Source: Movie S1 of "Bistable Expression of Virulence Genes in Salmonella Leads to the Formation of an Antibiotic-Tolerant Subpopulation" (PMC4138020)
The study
The authors grow clonal S. typhimurium in a microfluidic device, follow single cells by time-lapse microscopy, and examine virulence gene expression, growth and the response to antibiotics.

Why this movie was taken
It is an example of the basic ciprofloxacin experiment. The bacteria are a flagella mutant (used so cells stay in the channels) carrying a plasmid with GFP under the sicA promoter, a reporter for the type three secretion system 1 (ttss-1) virulence genes. Phase contrast shows the cells; green shows GFP. The narrow vertical channels are closed at the bottom and open at the top to a main trench with flowing medium; progeny can be pushed out there. The top-left label gives the current medium: LB, spent LB (filtered used medium, the condition used to induce ttss-1), spent LB with 0.05 µg/ml ciprofloxacin, then LB again. One frame every 5 min at 37°C; printed clock 00:00:00 to 16:10:00 (hh:mm:ss). Scale bar 4 µm.

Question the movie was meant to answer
How do individual cells grow, divide and express the reporter in each medium, and does their fate after ciprofloxacin relate to reporter expression?

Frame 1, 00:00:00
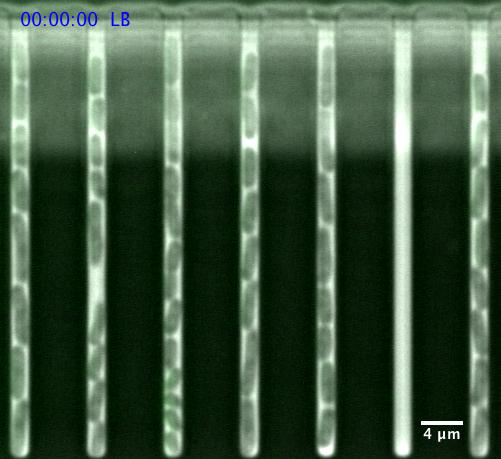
Clonal *Salmonella* grow here as single-file lineages. The cell at each closed end is retained and its progeny are pushed toward the trench, where flow carries them away while nutrients diffuse in. Without flagella, the cells cannot swim out. The sicA promoter drives GFP, reporting activity of the ttss-1 program, which builds the needle complex used to invade host cells. From other work, ttss-1 is bistable: in a clonal population only some cells switch it on, and these pay for it with slower growth. Because ciprofloxacin traps DNA gyrase on broken DNA, the coming medium changes ask whether expressing cells, perhaps through slower growth, survive better.

At the start, in LB, six of the seven channels hold rods about 3–7 µm long. This spread fits an unsynchronised population at different stages between divisions, though growth itself can't be judged from one frame. Most cells show no reporter signal clearly above the pale cast shared with the empty channel, so ttss-1 appears largely off. The exception is a cluster of short cells at the closed end of the third channel with faint, patchy GFP. They may be sisters retaining stable GFP from earlier expression, or cells still expressing it; later frames should distinguish dilution from synthesis.

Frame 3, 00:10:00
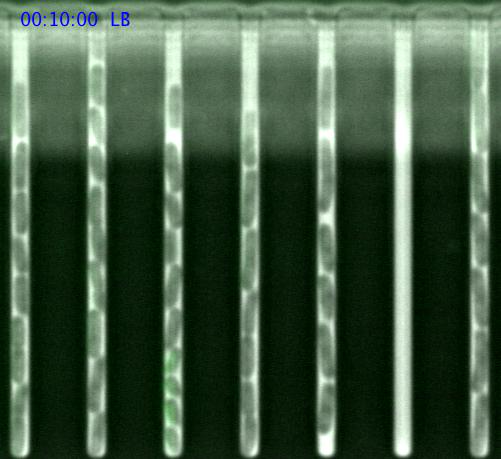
Most lineages are growing quickly in LB, converting plentiful nutrients into biomass. The retained cells in the first and fourth channels lengthen by about a quarter to a third in 10 min, which extrapolates to a doubling time near 25–30 min. In each of these channels, the elongating rod one or two places above the retained cell is now split in two by a septum. This growth pushes the files toward the trench, and some lineages have lost cells at the mouth to the flow. The retained cell in the fifth channel has slid away from the closed end, so position alone doesn't measure growth.

The third channel's GFP-positive cells remain four short rods, with no clear division and no obvious fading. They push up mainly in the first 5 min, then barely move. Little dilution fits slow growth, possibly the known cost of ttss-1 expression, but continued synthesis could also maintain the signal; 10 min cannot separate them. Neighbours still show no clear induction.

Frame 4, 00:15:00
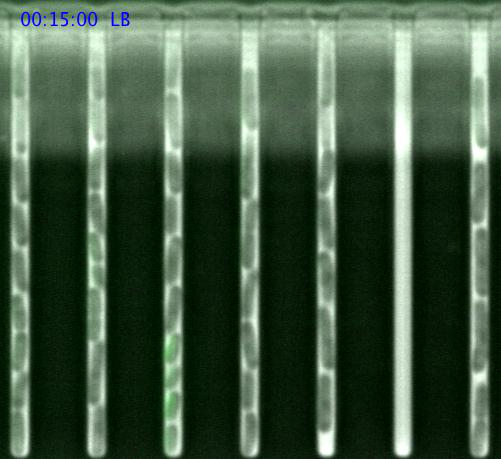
The fast-growing lineages now turn elongation into division. In the first and fourth channels, the retained mother cell lengthened by about 15% and then split into two short rods, so one daughter keeps the closed end while the other joins the outgoing file. The seventh channel's retained cell also lengthens and begins to show a division site near its middle.

The third channel's GFP-positive cells are growing too: all four remain undivided, but together they extend by about 15%, similar to non-expressing neighbours. This weakens my earlier suggestion that slow growth explains their lasting signal. Because GFP hasn't visibly faded despite the added volume, they are probably still making some, though five minutes of dilution would be subtle.

Midway along the second channel, a rod with a trace of GFP has divided into two short, faintly positive sisters. They probably share reporter inherited from their mother, so low ttss-1 activity may be more scattered in LB than it first appeared.

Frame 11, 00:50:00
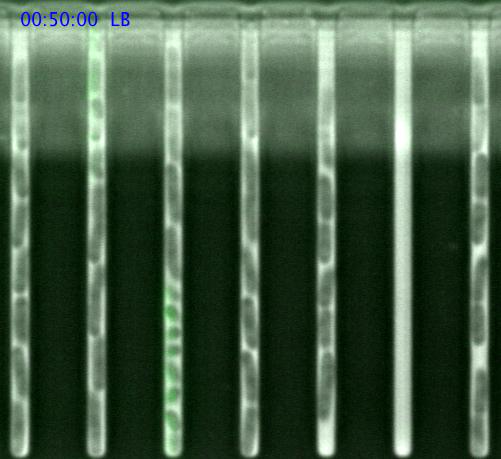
The third channel's ttss-1-expressing lineage is now dividing faster than it grows. Its four rods have become about eight short, sometimes almost round cells, yet their combined length has risen only about 40% in 35 min, a doubling time near 70 min. The non-expressing cells in neighbouring channels keep growing fast and stay longer. This reverses my 00:15:00 view: slow growth does accompany expression here, as the known cost predicts; on agar pads, expressing cells grew at roughly half the rate of non-expressing ones (PMC3145796). Continued division with little elongation probably means the lineage slowed after already committing to those divisions. Poor nutrient supply at the closed end is unlikely, because adjacent retained cells thrive.

GFP stays as bright or becomes brighter despite the added volume, so these cells are probably still synthesising it, before any spent LB arrives.

In the second channel, the faintly positive sisters brighten clearly by about 00:30 while dividing into several short cells. They are therefore probably making new reporter, not just sharing what they inherited as I suggested. Fast-growing, non-expressing cells behind them then carry them to the mouth. Position, rather than expression, is deciding which positive lineage is retained.

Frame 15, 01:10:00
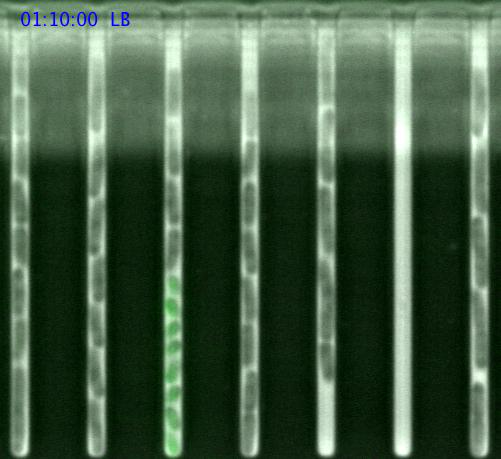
The ttss-1-expressing lineage in the third channel has now almost stopped growing. Its eight short cells do not divide, and their combined length rises only about 5–8% in 20 min. The non-expressing retained cell in the fifth channel elongates steadily and nearly doubles over the same period, a doubling time near 23 min. It then places a septum off-centre, leaving one sister about twice as long as the other; the longer one probably has further division sites to complete.

GFP brightens across the positive lineage. With so little dilution, even modest synthesis would raise its concentration, though delayed maturation of GFP made earlier could contribute. Expression may burden growth while slow growth helps reporter accumulate, and this sequence cannot establish which came first. The near-arrest strengthens the link with slow growth, still in fresh LB.

In the second channel, non-expressing progeny push the last GFP-positive relatives out, so that channel loses its expressing branch.

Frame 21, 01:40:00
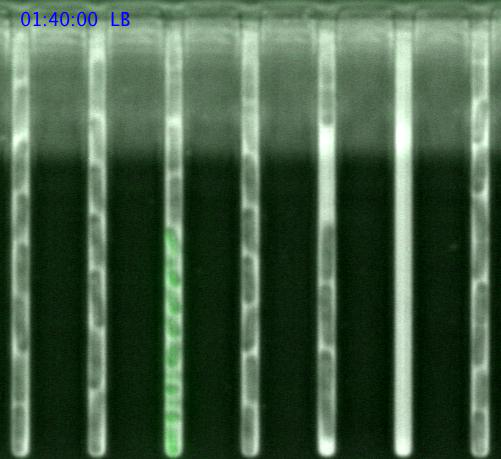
The expressing and non-expressing lineages continue to differ sharply in growth while sharing the same fresh LB. In the first and fourth channels, the retained GFP-negative cells divide, regrow and divide again within about 20–25 min. The fifth channel's short sister roughly doubles from its birth length, still undivided, so uneven division hasn't slowed its growth.

The third channel's ttss-1-positive file becomes about a quarter longer, but nearly all of that comes in one jump between 01:15 and 01:20. Before and after it, the file barely extends. The short cells, previously wedged together obliquely, probably shifted into a looser stack, with clearer gaps near the closed end, so I still read this as near-arrest. GFP stays bright without a clear further rise. With so little dilution, stable GFP could persist even if synthesis has fallen.

In the fifth channel the file separates: outer cells slide toward the trench and inner cells toward the closed end, with no sign of lysis.

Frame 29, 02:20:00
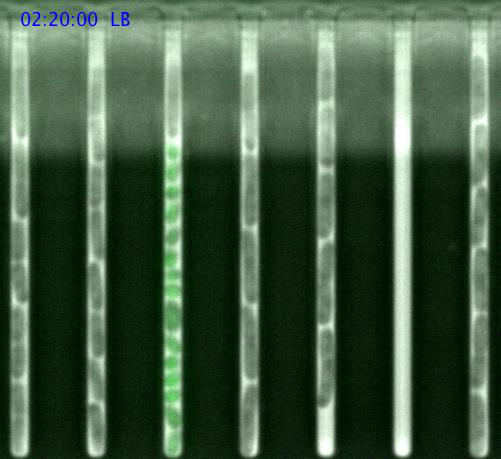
The ttss-1-expressing lineage in the third channel resumes growth and division, still in fresh LB, so the near-arrest I described was only a temporary slowdown. Its file barely lengthens from 01:45 to 02:00, then extends by about 25% in the next 20 min. Over the whole interval it gains about a third, while its roughly eight or nine cells become about fifteen. Division still outpaces elongation, leaving short, often nearly round cells. Some of the extension comes from looser stacking, so true growth is somewhat lower; the non-expressing retained cells in the first and fourth channels still divide and regrow on a 20–25 min cycle.

GFP stays bright in almost every descendant despite the added volume, so continued synthesis probably offsets dilution, and the state appears to be inherited through these divisions. The expanding positive file pushes its non-expressing neighbours toward the mouth.

In the fifth channel, the inner cells slide back outward and close the earlier gap, leaving the closed end empty.

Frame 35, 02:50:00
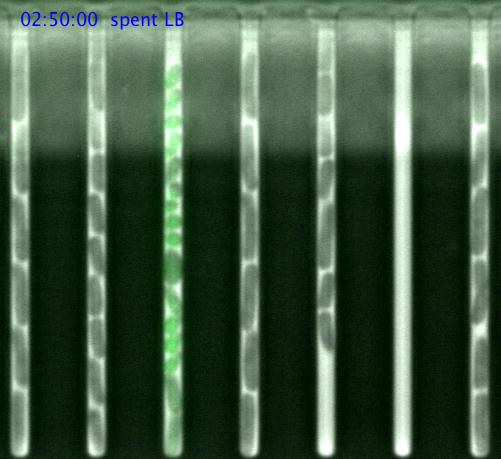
The arrival of spent LB cuts growth sharply, as expected when nutrients run down. Non-expressing retained cells in the first and fourth channels divide near 02:25 and lengthen quickly until about 02:40, when the label changes. They then barely extend through 02:50, and the fourth-channel file nearly stands still. Division lags behind this slowdown: septa already forming are completed in the second channel and in the fifth channel's innermost cell, leaving shorter daughters with almost no added length.

The ttss-1-positive file gains about a quarter, mostly from 02:25 to 02:35 in fresh LB and partly through looser packing. It ejects its last non-expressing neighbour, so only expressing cells remain in that channel. The closed-end cells have become longer and dimmer, so dilution probably now outruns synthesis there, qualifying my claim that synthesis balances it; the shortest cells stay brightest. No new lineage visibly turns on GFP, but 10–15 min leaves little time for induction and GFP maturation.

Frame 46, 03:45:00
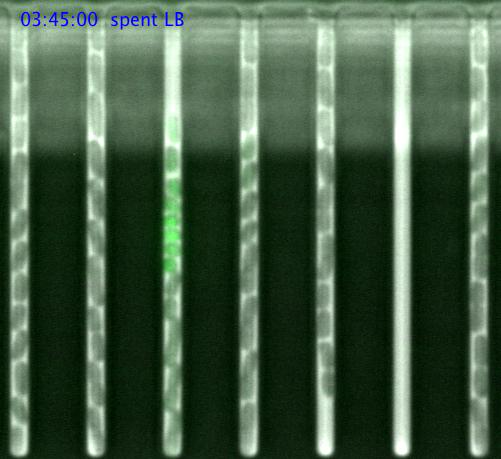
The lineages adapt to spent LB, growing slowly instead of staying nearly stopped as I described at 02:50. In the fourth channel, the retained cell divides near 03:20 and its closed-end daughter then lengthens by roughly 40% in 25 min, a doubling time near 50–55 min, about twice that in LB. Divisions outpace elongation, so rods in several channels become markedly shorter, the smaller size expected at slower growth.

The third channel's positive lineage splits into two behaviours. The dim cells at the closed end elongate and divide, more than doubling their combined length in 55 min. They grow paler, so dilution probably outruns synthesis. The adjacent bright, short cells also extend, but only by about a fifth from 03:15 to 03:40, against nearly half for the dim cells, and they brighten further. This ties slower growth to high reporter even among close relatives. Between 03:10 and 03:20 the outer half of this file disappears, probably into the flow.

Faint GFP now appears in a few outer cells of the fourth and seventh channels, probably new ttss-1 induction about an hour after the switch, but only in a minority.

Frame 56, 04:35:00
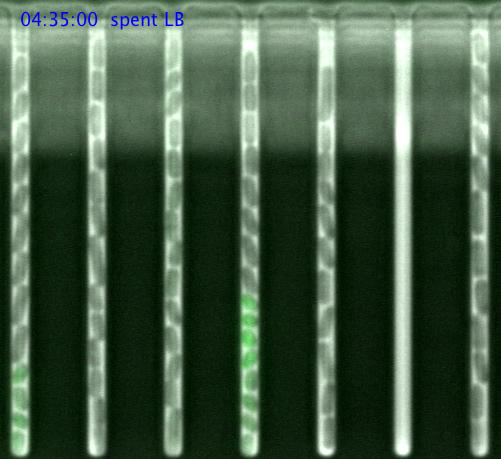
Spent LB is now inducing ttss-1 in retained lineages, though still in only a minority. Faint GFP appears by 03:55 in cells near the closed ends of the first and fourth channels, then brightens while they divide into about four and eight short cells. GFP rises despite that growth, so new synthesis is likely.

The fourth-channel group extends by about 30% up to 04:20, then hardly at all by 04:35, repeating the third channel's earlier pattern of division outpacing growth. The first-channel group gains only about a third in 40 min, a doubling time near 95 min. Here GFP appears before the marked slowdown, suggesting that expression precedes it, though reporter maturation blurs the timing.

The third channel's pale cells lengthen their file by about two-thirds in 35 min, a doubling time near 50 min, and push out their bright relatives. They fade almost to background, so the inherited state I described is reversible: synthesis has probably fallen and growth dilutes the remaining GFP. The outer positive cells I noted in the fourth and seventh channels are also expelled, while the second and fifth channels stay uninduced.

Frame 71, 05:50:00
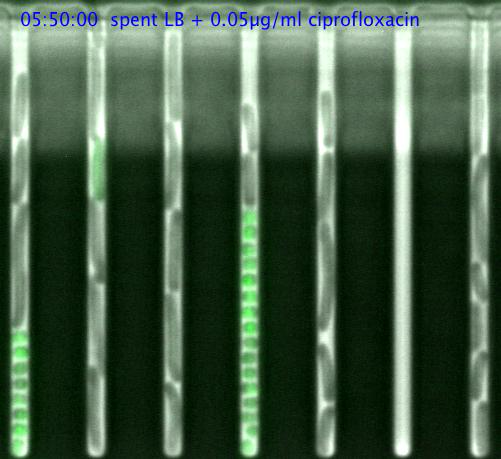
Ciprofloxacin, in the medium by 04:50, now uncouples growth from division in the non-expressing cells. A few divisions still finish, as near the seventh channel's closed end around 05:05, but most cells then elongate without dividing, so many become two to three times as long as before. This is probably an SOS response, in which damaged DNA leads to SulA blocking the division protein FtsZ.

The two retained ttss-1-positive lineages keep dividing. The first channel's four cells become about eight by 05:10, and the fourth channel's eight become about sixteen, mostly between 05:25 and 05:50. These files lengthen by only about 35–40% and 50–55%, leaving bright, nearly round cells. Slow growth may limit gyrase-linked damage, or they may be completing divisions already committed to. The fourth-channel file grew until about 05:25, so its stop at 04:35 was only a pause.

Induction also continues elsewhere. A long cell in the second channel turns on GFP from about 05:25 and brightens, so expression alone doesn't guarantee the short form. Near the third channel's mouth, a few cells brighten from about 04:50 and are expelled by 05:15. They descend from the lineage that had faded, so a reverted lineage can probably switch on again. No lysis is visible, and survival remains untested.

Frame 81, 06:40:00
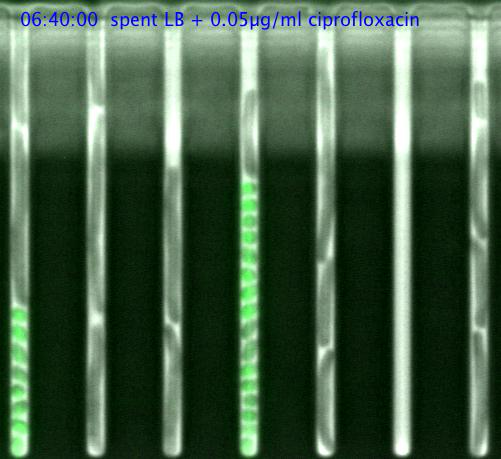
The ttss-1-positive lineages now stop dividing under ciprofloxacin. The first channel still holds about eight cells and the fourth about sixteen, as at 05:50, while their files lengthen by only about 20% and 10%, partly because the cells repack at angles. This favours my earlier idea that those divisions were already committed. Reporter stays high or rises slightly, as expected when little growth dilutes it.

Non-expressing cells keep making biomass without visibly dividing. Most reach about 1.5 to more than 2 times their previous length, so doubling times range from about 40 to 90 min, overlapping the rate in spent LB before the drug. They are becoming filaments, consistent with an SOS division block.

The second channel's positive cell brightens but elongates by no more than about 10% before leaving for the trench by 06:25. Though rod-shaped, it too links expression to slow growth. Its fate is lost to view. No cell visibly lyses, so survival awaits drug removal.

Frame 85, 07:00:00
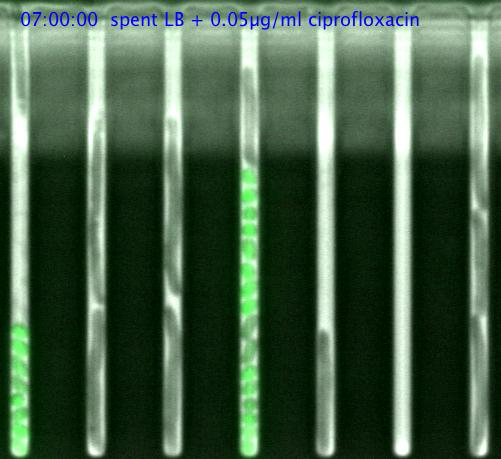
Ciprofloxacin still blocks division in the non-expressing cells, and some now probably lyse. In the first channel, the filament lying against the ttss-1-positive file vanishes between 06:55 and 07:00, while the outer filament keeps its place at the mouth. With that route blocked, and faint residue left where it lay, bursting is far likelier than expulsion. In the fifth channel, two long filaments vanish together between 06:45 and 06:50, leaving faint residue that fades over about 15 min. At least one probably lysed, though flow may have taken the other.

The remaining filaments still grow, but more slowly. Over 20 min, those retained in the second, third, fifth and seventh channels lengthen by only about 10–20%, implying doubling times of roughly 80–130 min, against the 40–90 min I estimated at 06:40. Accumulating DNA damage may be starting to limit biomass production, but poorer medium in spent LB could contribute.

The ttss-1-positive cells neither clearly divide nor fade. The fourth-channel file extends by about 5%, while the first-channel file shortens by about 10%, partly as its neighbouring filament disappears. Much of the earlier gain there was therefore packing, not growth. Little growth dilutes the stable GFP, so its persistence doesn't require continued synthesis.

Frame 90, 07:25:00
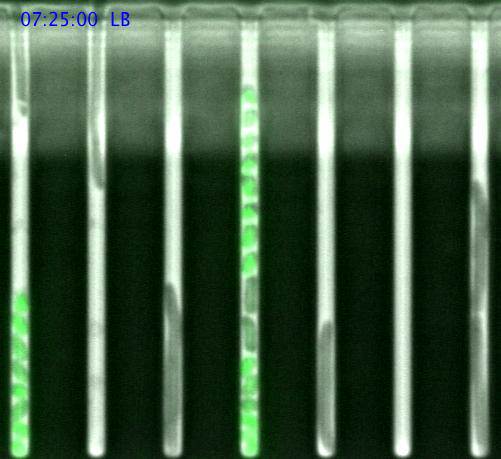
Ciprofloxacin is replaced by LB from 07:15, but ten minutes brings no clear division in either cell type. Residual drug, trapped gyrase or unrepaired DNA probably keeps the block in place, so resumed growth alone would not show recovery.

The third channel's retained GFP-negative filament still elongates, by about 10–15% over 25 min, with no immediate surge in fresh nutrients. The fifth channel's gains 6–7%, nearly all before 07:10, and then stops, while the seventh channel's inner filament is already static. The first-channel ttss-1-positive file extends by about 5% before the switch and nearly 20% after it, perhaps renewed growth, although looser packing could contribute. In the fourth channel, most of the 25–30% extension follows the outer filament's exit between 07:15 and 07:20. Its rounded cells then spread apart, and two dim ones settle lengthwise, so this is chiefly repacking.

The second channel's retained filament vanishes by 07:10, leaving faint residue along the stretch it occupied, so it probably lysed. Its outer neighbour moves about 10 µm outward in the same interval, perhaps driven by the burst, and stays at the mouth. Outer filaments in the third and seventh channels also disappear, by 07:15 and 07:25, but leave clean channels, so flow probably removed them before their survival could be tested.

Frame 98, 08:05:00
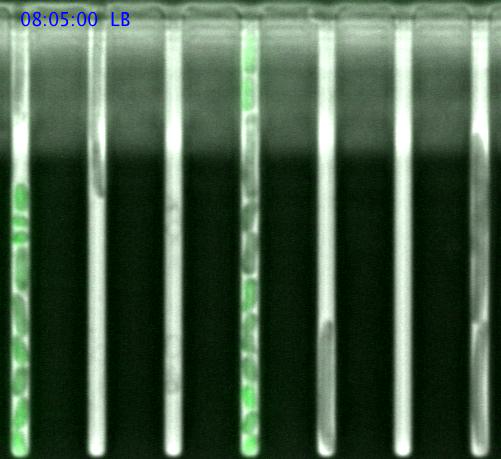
The ttss-1-positive lineages recover from ciprofloxacin: they are growing again and starting to divide. The first-channel file extends by about two-thirds in 40 min, with a close pair of short, probably newborn sisters near its outer end. In the fourth channel, the two dim cells each roughly double in length, and the lower one divides by 08:00, so gyrase function and DNA integrity are probably restored enough for division. GFP pales as the positive cells lengthen, probably because dilution outruns synthesis in LB. Bright outer relatives are pushed into the trench.

The non-expressing filaments fare worse. The fifth-channel filament and the seventh channel's inner one remain arrested, although the latter's outer neighbour gains nearly 40%; none visibly divides. The third-channel filament is still elongating at 07:30 but has gone by 07:35, leaving patchy residue along the stretch it filled. It probably lysed, as the second channel's retained filament did earlier, so continued elongation in LB is no sign that a filament will survive.

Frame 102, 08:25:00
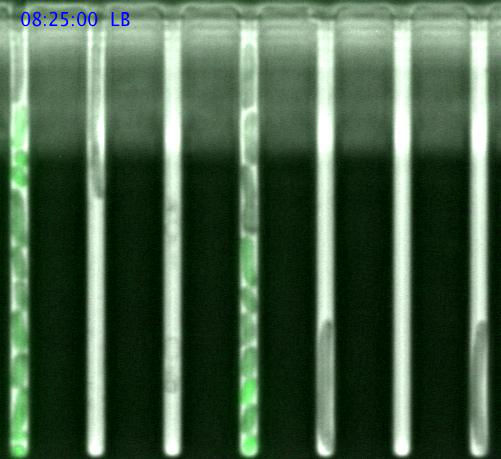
The ttss-1-positive lineages now rebuild themselves after ciprofloxacin, and the cells with least reporter grow fastest. In the fourth channel, the two dim sisters born by 08:00 together lengthen by about 65% in 20 min, a doubling time near 28 min, close to drug-free LB. Their long dim neighbour divides by about 08:10. The brighter file nearer the closed end extends only about 25%, and its brightest cell barely grows. The first-channel file gains nearly 30%, with at least one probable division as GFP pales along its middle. Dilution can explain this fading, but lower ttss-1 expression could also be what permits faster recovery.

The non-expressing filaments show no division. Those in the fifth channel and at the closed end of the seventh stay arrested. The seventh channel's outer filament lengthens by about another 20% to 08:20, making biomass without dividing, then disappears by 08:25. The channel left clean suggests expulsion, though lysis isn't excluded, so its survival remains unknown.

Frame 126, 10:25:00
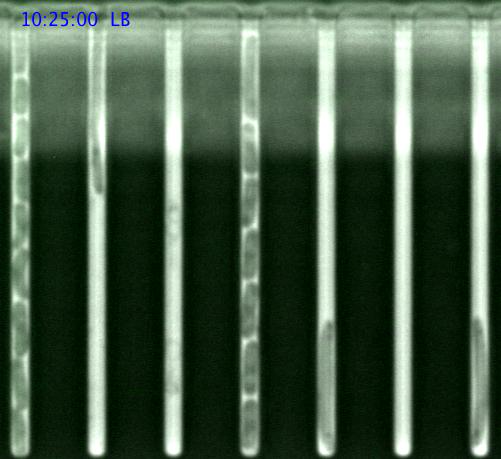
The ttss-1-positive lineages have now recovered fully enough to sustain growth and division, and their descendants have returned to an almost reporter-negative state. In the fourth channel, even the bright, nearly static cell of 08:25 recovers: it elongates by about half between 09:05 and 09:25 while paling, and has divided by 09:35. High reporter delayed its recovery rather than preventing it. Not every positive cell follows in view. In the first channel, one bright rod lengthens by less than 20% from 08:35 to 09:35, without dividing or fading, and growing relatives push it out by 09:45. Earlier expression therefore doesn't guarantee prompt regrowth. The rest of that channel fades later, with GFP persisting near its closed end until about 10:15. By 10:25 both channels hold larger, regular rods near background, as expected if sicA expression has fallen in fresh LB and growth dilutes stable GFP.

The fourth channel's file slides outward by 08:40, then refills the closed end. Its bright, round innermost cell is no longer distinguishable, so it may have lysed.

The filaments in the second, fifth and seventh channels neither lengthen nor divide for two hours. They are probably dead or irreversibly arrested. Here survival follows prior ttss-1 expression, though only two lineages recover and several filaments were lost to flow untested.

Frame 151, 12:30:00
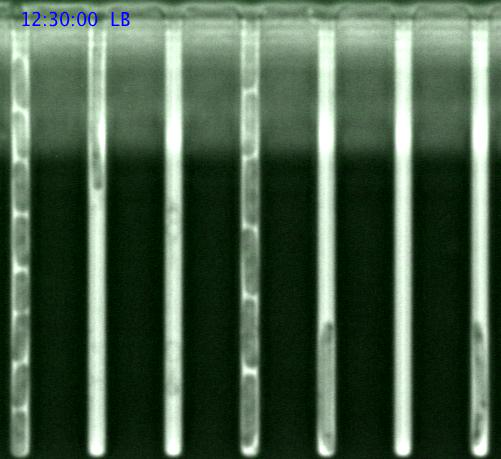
The recovered lineages are in sustained growth, with ttss-1 now apparently off. In the first channel, a trace of GFP at 10:25 fades to near background by about 11:30 and doesn't return, as expected if sicA expression is low and each division dilutes what remains. Its cells are markedly longer around 11:05, then shorter again by 12:30. Most neighbours lengthen together, so this could simply reflect related cells passing through the division cycle nearly in step. The fourth channel also keeps turning over regular rods. Genome replication and division therefore seem restored, and the survivors are now reporter-negative descendants of expressing ancestors.

The seventh channel's filament keeps its length but, between 12:10 and 12:30, its interior becomes patchy, with pale stretches and dense clumps. Its envelope has probably failed and its cytoplasm is leaking or collapsing, which favours death over the reversible arrest I couldn't exclude. The second- and fifth-channel filaments remain static and fairly uniform, so whether they are dead or dormant is still unresolved.

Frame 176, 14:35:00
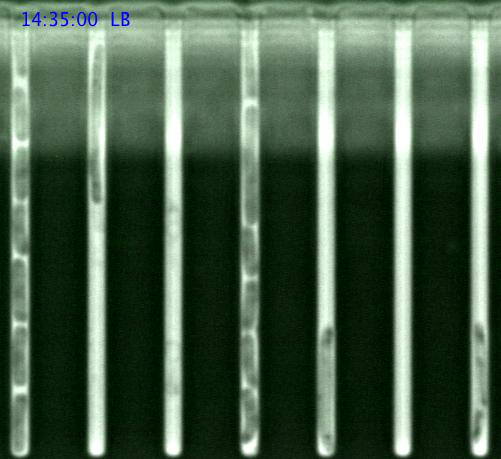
The descendants of the ttss-1-expressing cells keep proliferating with normal LB physiology. In the fourth channel the retained cell lengthens by about 80% from 12:50 to 13:10, a doubling time near 25 min, matching growth before the drug. By 13:55 a much shorter cell holds the closed end, as expected after division. Some rods in the outer file stay about twice as long as their relatives, so division timing varies; residual damage is possible, but so is ordinary variation. Reporter stays near background, with no sign of ttss-1 returning.

The fifth channel's non-expressing filament no longer looks uniform. Its length holds, but dense clumps become more distinct toward its ends while its middle pales, resembling the seventh channel's filament and favouring death over the dormancy I left open at 12:30. The second channel's filament slides inward by 12:40, then slightly outward, which is passive movement. Both of its ends are now in view, and it shortens by about a tenth by 14:35 while dense spots show along its length. Growing cells do not shrink, so this too favours death, although tilting could account for part of the change.

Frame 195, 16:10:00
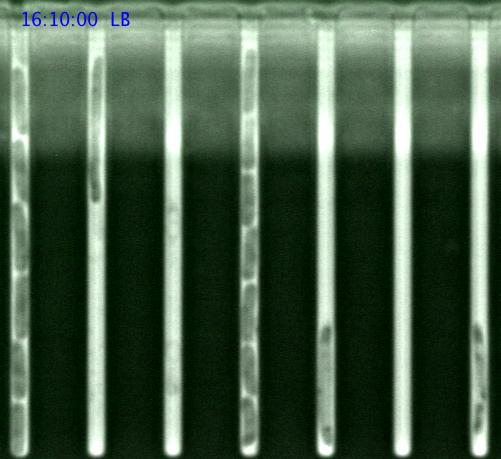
The descendants of the ttss-1-expressing cells continue to fill the first and fourth channels with fast-cycling, near reporter-negative rods. The fourth channel's retained cell lengthens by about half from 14:35 to 14:50, a doubling time near 25 min. Shorter cells later hold that closed end, as expected after division.

None of the non-expressing filaments recovers in nearly nine hours of LB. The second channel's filament shortens by roughly another 6%, leaving a dense inner end, which suggests lost turgor and favours death, though tilting could contribute. The fifth and seventh channels' clumped filaments neither grow nor divide.

Survival here therefore follows earlier ttss-1 expression, consistent with slow growth reducing ciprofloxacin damage. Reversion to fast, reporter-negative growth fits transient tolerance rather than inherited resistance, but no second drug exposure in this movie tests that. With only two surviving lineages, and with some filaments probably lysed and others lost to flow, this movie illustrates the association without proving that expression or slow growth causes it.

